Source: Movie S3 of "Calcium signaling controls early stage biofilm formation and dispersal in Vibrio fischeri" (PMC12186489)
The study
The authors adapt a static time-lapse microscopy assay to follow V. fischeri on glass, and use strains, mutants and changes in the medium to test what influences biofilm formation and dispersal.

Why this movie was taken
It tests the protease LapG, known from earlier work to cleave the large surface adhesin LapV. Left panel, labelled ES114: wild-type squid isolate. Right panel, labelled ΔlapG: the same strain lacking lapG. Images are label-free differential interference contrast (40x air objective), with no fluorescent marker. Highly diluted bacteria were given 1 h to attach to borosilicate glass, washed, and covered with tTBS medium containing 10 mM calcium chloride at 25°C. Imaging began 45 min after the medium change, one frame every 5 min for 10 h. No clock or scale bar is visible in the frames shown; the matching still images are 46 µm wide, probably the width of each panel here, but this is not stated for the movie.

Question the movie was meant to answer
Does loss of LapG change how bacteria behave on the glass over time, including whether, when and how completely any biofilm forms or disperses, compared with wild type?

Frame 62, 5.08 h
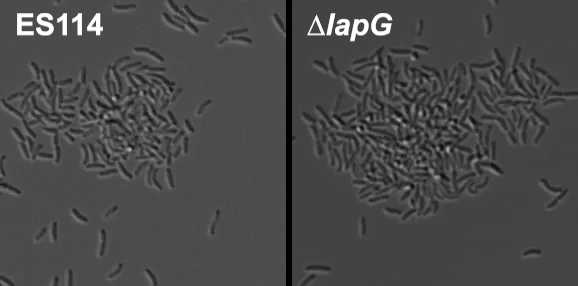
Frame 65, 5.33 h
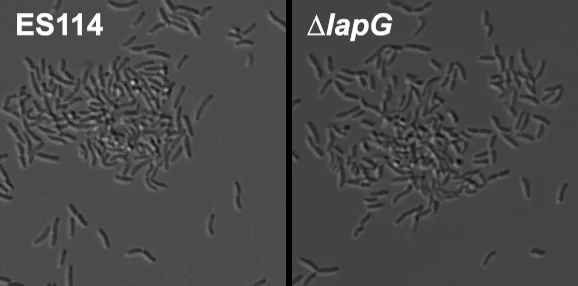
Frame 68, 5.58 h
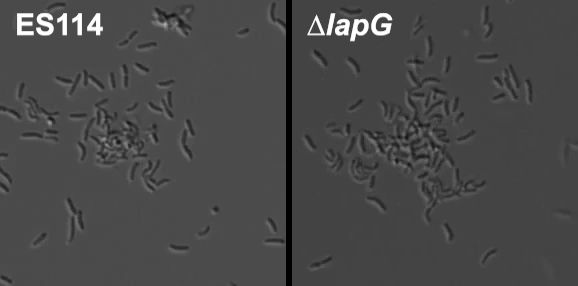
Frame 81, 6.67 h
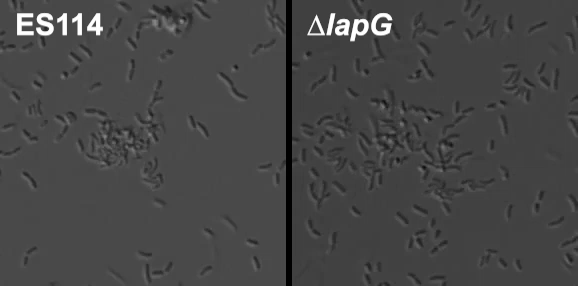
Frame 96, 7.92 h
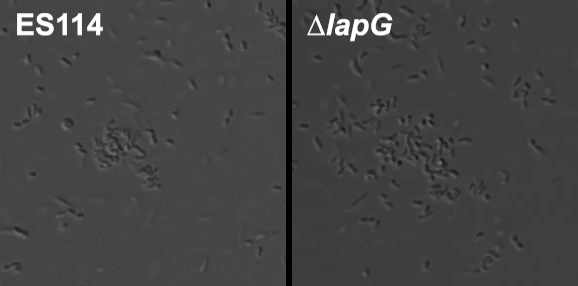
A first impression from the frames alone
A colony bunches into a raised rosette during release and later disappears as a unit. Frames: the isolated wild-type group, flat rods at 5.33 h, bunches by 5.50-5.58 h into a raised clump, looks like a rosette by 6.42 h, is still present at 7.75 h and gone at 7.83 h. Inference: cells can lose grip on glass while keeping or gaining grip on each other, giving release of an aggregate instead of single swimmers. The clump lies at the field margin and may have moved out of view.

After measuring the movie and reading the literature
A bacterial patch crumples, clings, then vanishes
In one field, as neighbouring marine bacteria let go of the glass, one small flat patch of about ten cells bunched within five minutes into a raised-looking clump that shifted about for over two hours and then was gone from view between two frames.

What cannot be settled comes first: the clump sat at the field edge, so its final departure and its height are untested, and it is one event in 1 of 16 comparable panels.

A small side colony near the top of the wild-type field starts as one rod at 3.75 h, becomes two, then four, and by 5.25-5.42 h is a flat patch of about ten separately visible rods. The main colony begins to fall apart at 5.3-5.4 h. At 5.50 h the patch has folded: footprint 1053 to 796 px, peak contrast 28 to 50, part of it out of focus. Neighbours stay sharp and the panel drifts about a pixel, so it is not refocusing. No arriving debris is seen. Some edge rods are gone at the same moment, however, so cell loss may share in the shrinkage, and the footprint is back to 1113 px by frame 72.

The clump is followed by eye for 28 frames. It turns, looks radial near 6.4 h, and from about 6.8 h shifts some 25 px left while partly cut by the border; its contrast dips at times close to flat values. It is present at 7.75 h and absent at 7.83 h, while nearby attached groups have not moved. Lifting off and sliding out of view are almost equally likely.

It is not shown to be a general mode of release. The same detector found no sustained clump in 14 other ES114-background panels at 10 mM calcium or in the lapG mutant here, though it fired on thick biofilms. In this very panel a small group nearby vanished without clumping and another stayed flat. A similar patch in Movie S2 was lost piecemeal, the lapG side patch thinned while flat, and EGTA left scattered flat cells.

The simplest account is that grip on glass failed before grip between cells. The folding fits this, but adhesion was not measured; flagellar or pilus pulling, a local current or an unusually sticky clone remain open.

The paper measures 2D area and reports coordinated release with small residual attached areas; the text, Fig 3 and legends examined do not describe folding or aggregate departure. The Fig S3 plot was not viewed. In V. cholerae, leaving as aggregated groups and compaction through cell-cell links are published, so this is a single new case of a known kind. A wider field with z-stacks, and sampling of the liquid at 5-8 h, would decide whether aggregates really leave.

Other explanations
1. Settled debris or floating clump landing on the patch: about 6%. Against: the patch's own rods are seen folding at 65-67.
2. Focus or drift artefact: about 2%. Against: drift about 1 px, neighbours sharp.
3. Upward growth or overlap instead of peeling: about 10%. Against: too fast (5 min). For: later footprint growth.
4. Active pulling by flagella or pili, or a local current: about 12%; swimmers streak through the field. Not testable at 5-min intervals.
These share the total with the 70% above. Separately, an unusually sticky clone could explain the cohesion; untested.
General rule for ES114: disfavoured. Nearby in the same panel a group of three or four cells disappears over frames 66-69 without clumping, a right-margin group stays flat to frame 100; a similar patch in S2 wild type is lost piecemeal over 64-70; the delta-lapG side patch thins while flat; EGTA leaves flat scattered cells.

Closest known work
PMC11695861 (opened), nearest: Vibrio cholerae biofilms disperse "as aggregated groups" when cell-matrix attraction turns to repulsion. Same: cohesive clumps leaving a Vibrio biofilm. Differs: large delta-rbmA biofilms at 12-17 h, clumps formed by depletion and removed by an applied wash. Left as new: a small flat V. fischeri patch folding on glass without a wash, seen once.
PMC11627390 (opened): during V. cholerae dispersal remaining cells compress inward, held by RbmA links. Same: cohesion compacts what remains. Differs: three-dimensional biofilms whose core stays.
PMC3161981 (opened, one passage; abstract): Bap1 anchors to surfaces, RbmA joins cells, so the two grips are separable in V. cholerae. No peeling seen in what was read.
PMC7768729 and PMC5856753 (abstracts only): dispersal mutant screen; polar adhesion shaping microcolonies.

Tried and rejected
Label text or edges leaked into the first blob measure for several panels; a check repeats it with a static label mask and is the one used. Smoothed intensity also rises on dense flat colonies before release, so it does not prove height. The blob run is interrupted when the border cuts the clump, so it would also miss similar edge cases in other panels. Cells in the clump could not be counted. Literature searches found no report in V. fischeri; they cover open papers' titles and abstracts only.

